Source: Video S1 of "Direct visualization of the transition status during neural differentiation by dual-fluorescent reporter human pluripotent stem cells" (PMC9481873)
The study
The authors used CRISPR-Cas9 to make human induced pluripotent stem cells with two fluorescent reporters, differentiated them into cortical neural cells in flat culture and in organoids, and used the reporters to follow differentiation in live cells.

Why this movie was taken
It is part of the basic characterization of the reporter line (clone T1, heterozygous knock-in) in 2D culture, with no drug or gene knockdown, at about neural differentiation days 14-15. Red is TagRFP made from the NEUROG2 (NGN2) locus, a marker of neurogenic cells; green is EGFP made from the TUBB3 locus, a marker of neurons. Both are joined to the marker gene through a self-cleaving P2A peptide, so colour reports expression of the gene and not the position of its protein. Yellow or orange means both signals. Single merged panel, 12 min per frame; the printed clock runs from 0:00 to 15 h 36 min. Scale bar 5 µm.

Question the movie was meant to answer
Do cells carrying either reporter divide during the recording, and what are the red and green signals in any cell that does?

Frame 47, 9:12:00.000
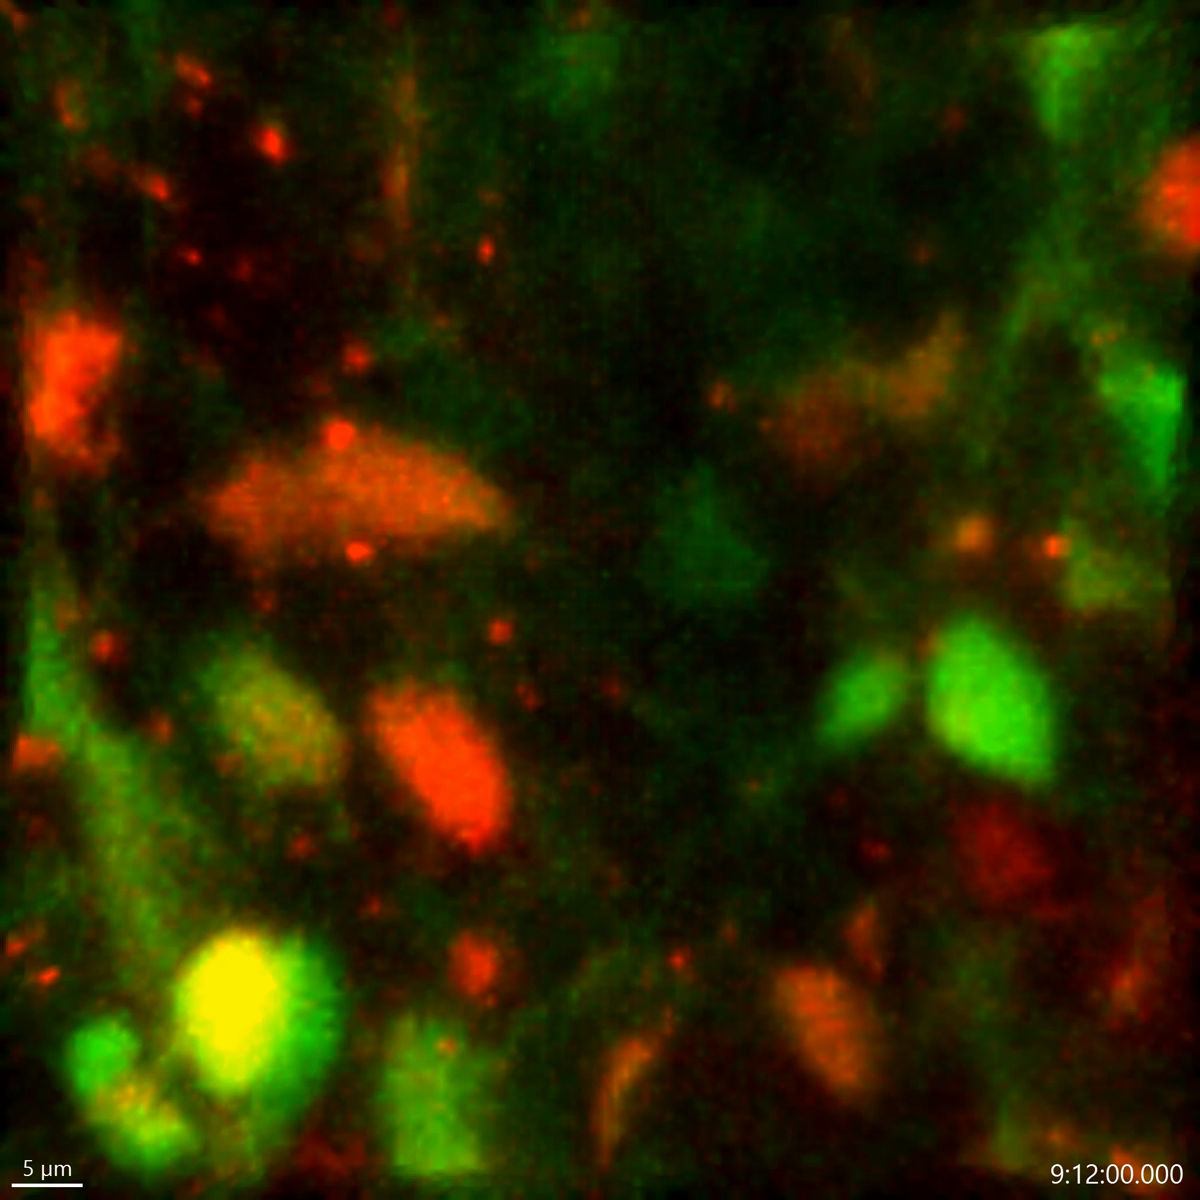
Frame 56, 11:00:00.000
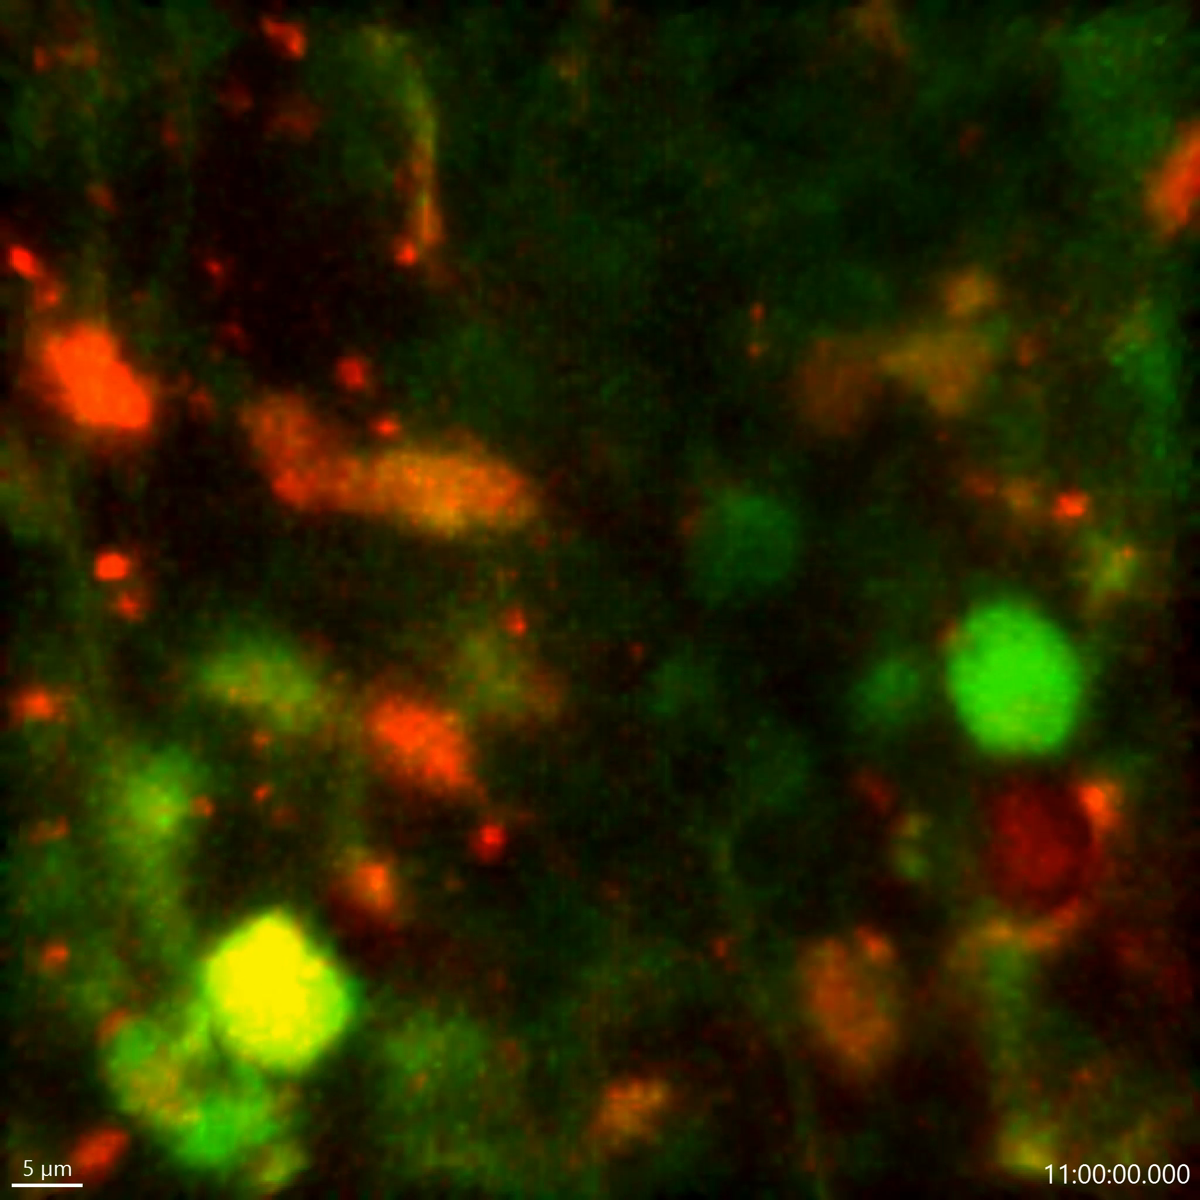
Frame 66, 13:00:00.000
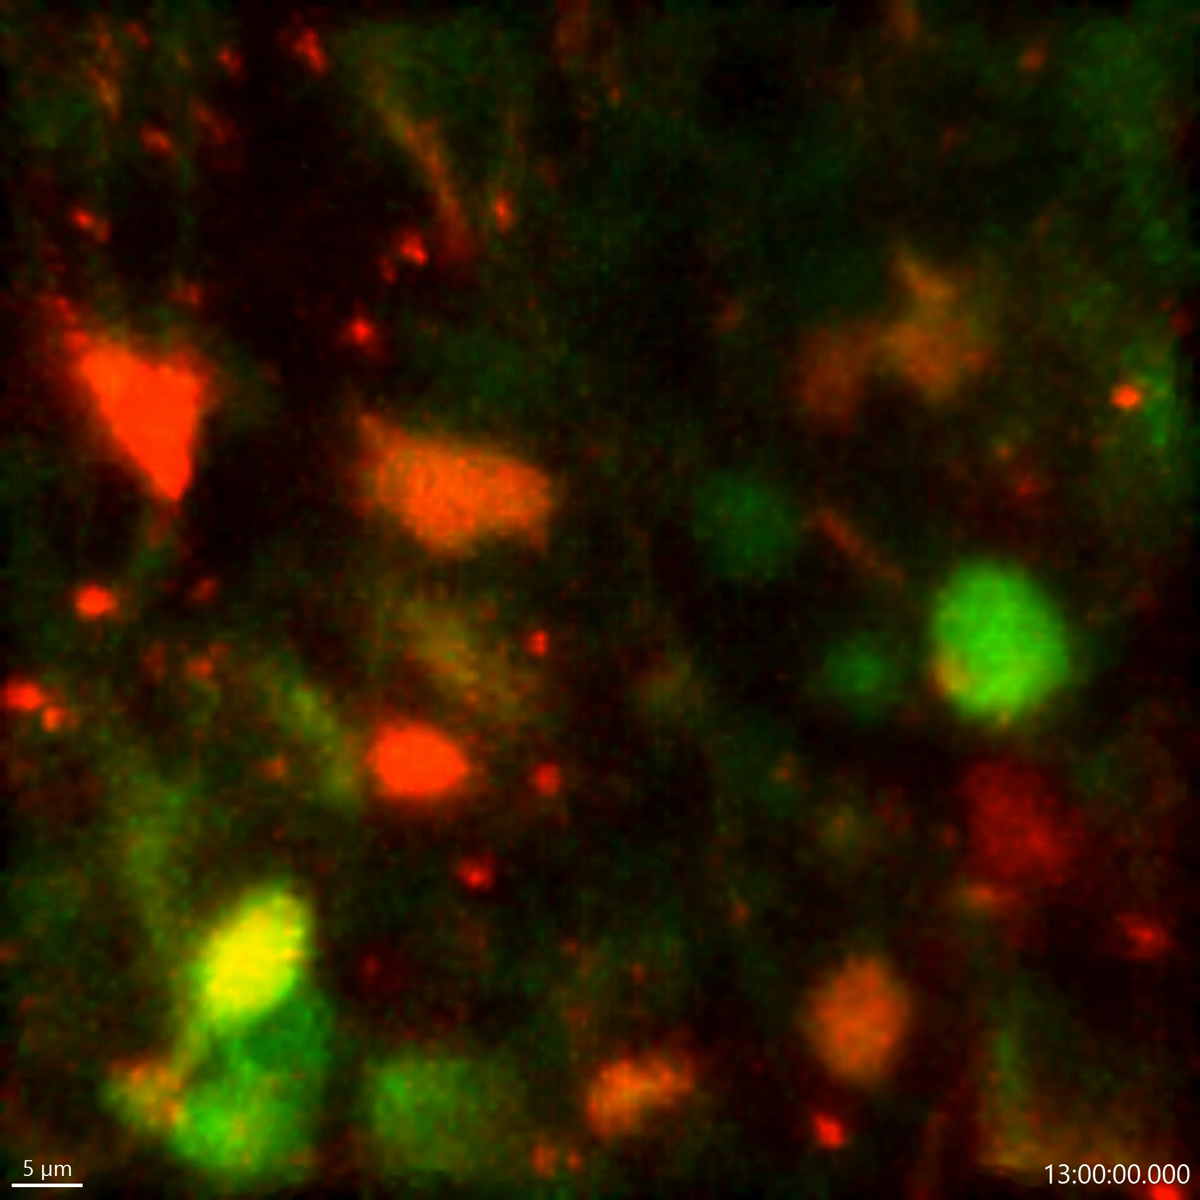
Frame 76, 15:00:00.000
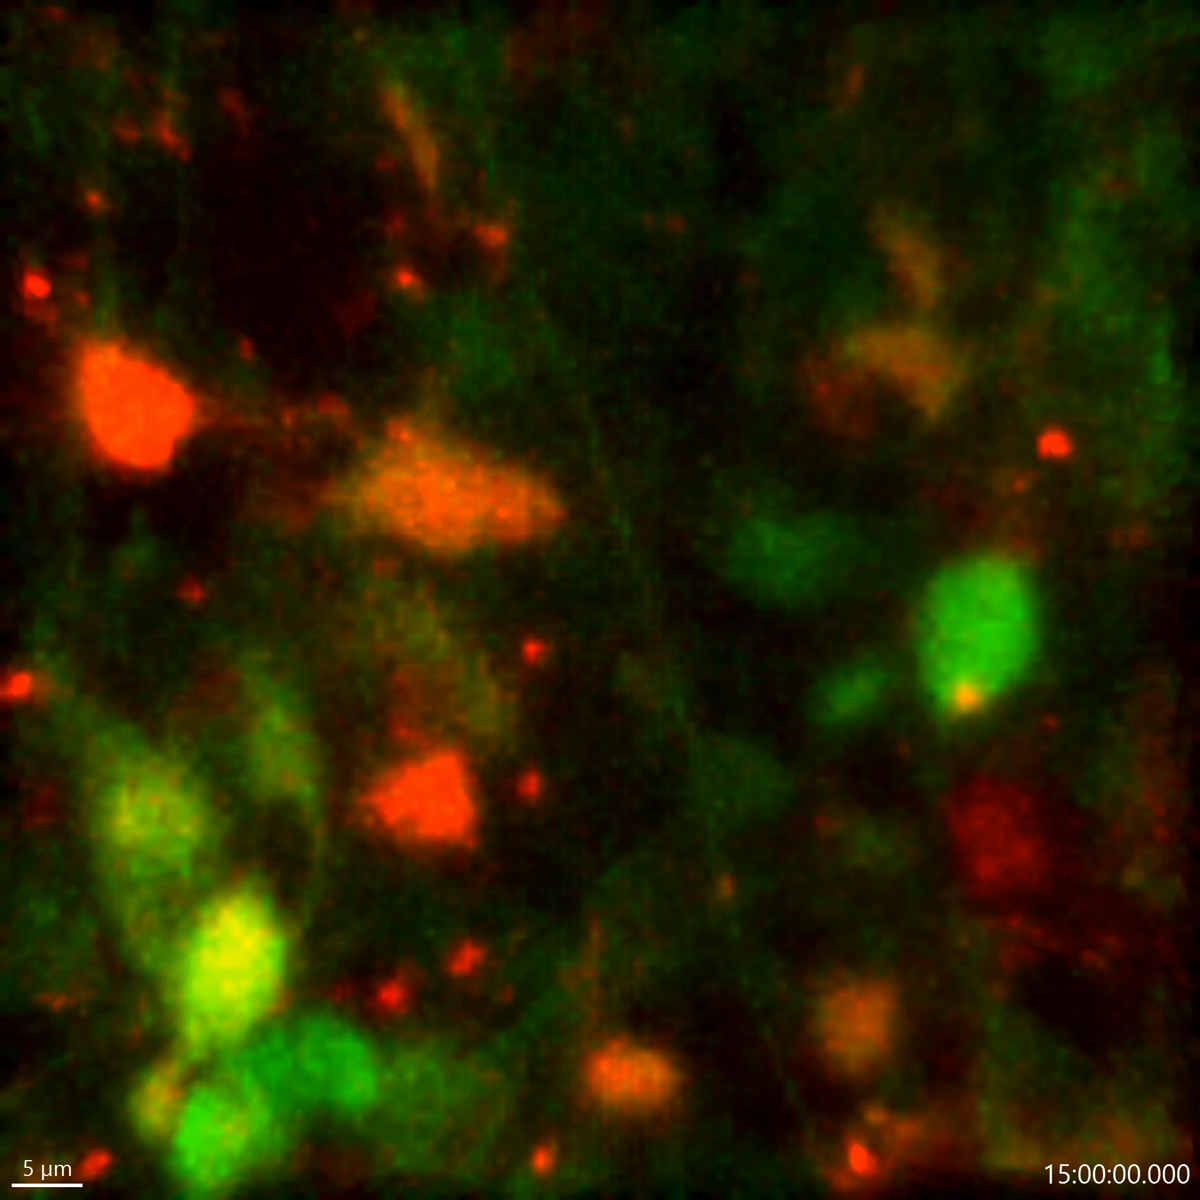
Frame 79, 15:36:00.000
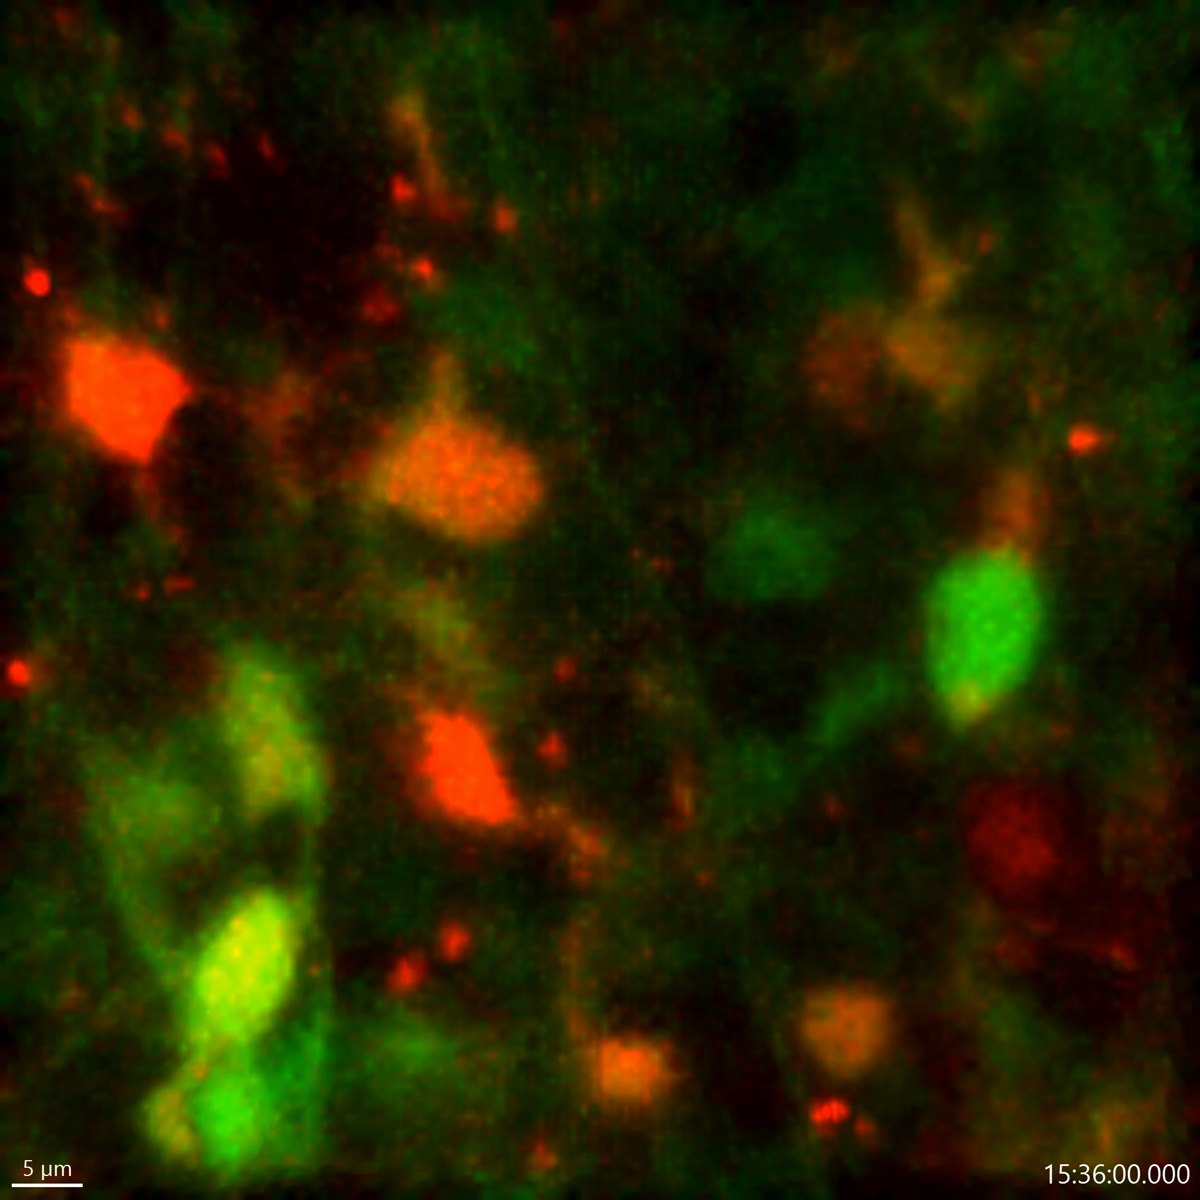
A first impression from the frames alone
The daughters come back together within about an hour and only one body can be followed. Seen: two bodies with a dark gap at 8:12-8:24, wings meeting at the midline by 8:48, one spindle by 9:12, a partly waisted body around 10:24-11:24, and one compact body from about 12:24. The second daughter is never seen leaving. Inference: one daughter lies over or under the other, or left the plane. Failed abscission giving a binucleate cell, or a long-lived bridge, is less likely but not excluded. If it recurred, NEUROG2-positive mitoses might often abscise late or fail.

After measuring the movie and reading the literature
Divided daughter cells stay touching, then one fades
In the one division filmed, the two daughters of a red NEUROG2-reporter cell flatten back against each other, an outline with two parts stays visible for most of the next four hours, and then only one body is seen around the time the focus seems to change; whether they fully separated cannot be tested here.

What cannot be tested comes first. The movie shows one division, with two free cytoplasmic colours and no nuclear, membrane or depth information. Whether the daughters were cut apart cannot be read from it, and one cell supports no statement about NEUROG2-positive divisions in general.

The event is real. The red cell divides at about 8:12, and for two frames the daughters are joined by a dim neck at half the brightness of the cells. Within 12-36 minutes the neck has widened into a broad contact and both cells have flattened, as daughters do when they respread after mitosis.

The claim that one body alone can be followed afterwards is too strong. After a compact stage near 9:12-9:36, a notched, two-toned body is seen again from about 9:48 to 12:00. Its left edge creeps rightward and then jumps between frames 61 and 62, while the right edge barely moves. Over frames 60-64 the green background falls by about a third. The 4 other red tracks present also change in size or brightness, but unevenly, so a focus change is likely rather than shown. The late body is two-toned and notched again.

Does it still hold two cells? During frames 54-61 the green:red ratio of the two parts differs by 0.56-0.83 log2 units, which should not last in one cytoplasm. Averaged over eight frames the body reaches 0.66; 13 of 14 other red track segments stay at or below 0.46, but one beside bright cells reaches 0.72. The final body itself reaches 0.56 in the opposite sense. The colour test therefore leans towards two cells without settling it. Integrated red is no help: the flat mother was no brighter than the final body. The left wing also nearly vanishes at frames 47-49, so I infer, rather than see, that the later left part is the same daughter.

The source paper shows the same division in Figure 1D. At +3 h, about frame 56, it puts two arrowheads on the two halves, and its plot ends there. The passages read do not discuss the contact or the later loss.

Daughters that stay together or reassociate after a brief separation are already documented in muscle satellite cells, and loss by movement out of the plane is noted in cortical progenitors. The other movie shows no division in sampled frames. My reading for this cell is ordinary respreading and overlap of sisters, about 80%; a joined or binucleate outcome, about 6-7%.

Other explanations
1) Sub-case of the best explanation: both daughters are still stacked in the final body (about one third of the 80%). For: two tones and a notch at frames 71-79. Against: uneven green background, and one cell with a process looks similar.

2) The left part at frames 50-61 is another red cell and the real left daughter left earlier, at frames 47-49 (about 10%). For: the left wing shrinks almost away then. Against: the contour is continuous, and no third cell is seen arriving.

3) Long-lived bridge or failed abscission, possibly binucleate (about 7%). For: the contact is never seen to open again, the body is one at the end, and the ratio is even across most of it at frames 62-70; 15.67% of control mouse progenitors failed abscission in one culture assay. Against: the lasting colour split and notch, with the limits given above. Untested directly.

4) Left daughter died (about 3%). For: red specks near the left edge at frames 70-79. Against: such specks occur throughout the movie, and no blebbing was seen.

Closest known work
Nearest: PMC3157006 (opened). Muscle satellite cell time-lapse (244 cells): daughters frequently remain associated or reassociate after a brief separation. Same behaviour; differs in cell type and in being counted. What is left as new here: only that one human NEUROG2-reporter cell does it.

PMC2398773 (opened): mouse Tis21/Tubb3 cortical progenitors; one example daughter could not be tracked after moving perpendicular to the imaging plane. Same tracking limit; no reunion in the passages read.

PMC7142149 (opened): Cep55-null mouse progenitors fail abscission (69.33% versus 15.67% of controls) and become binucleate, some staying connected up to 53 h. This is the rival, shown with evidence this movie lacks.

PMC9603694 (opened): review; mouse cortical abscission averages 57 min at E11.5 and 47 min at E13.5.

PMC11098750 (not opened, search text only): human basal radial glia division modes.

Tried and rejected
Halved integrated intensity as proof of a lost daughter: rejected (the flat mother has the same value). Colour split as decisive proof of two cytoplasms: downgraded after controls (1 of 14 segments exceeds it, and the final body reaches 0.56). Uniform focus shift as proven: downgraded, since the other tracks change unevenly. Exact repeated frames: none found. Saturation: at most 9% of pixels when this cell is segmented alone. Tracking after frame 69 first merged the left neighbour and was masked. Two scripts returned no output and were redone.

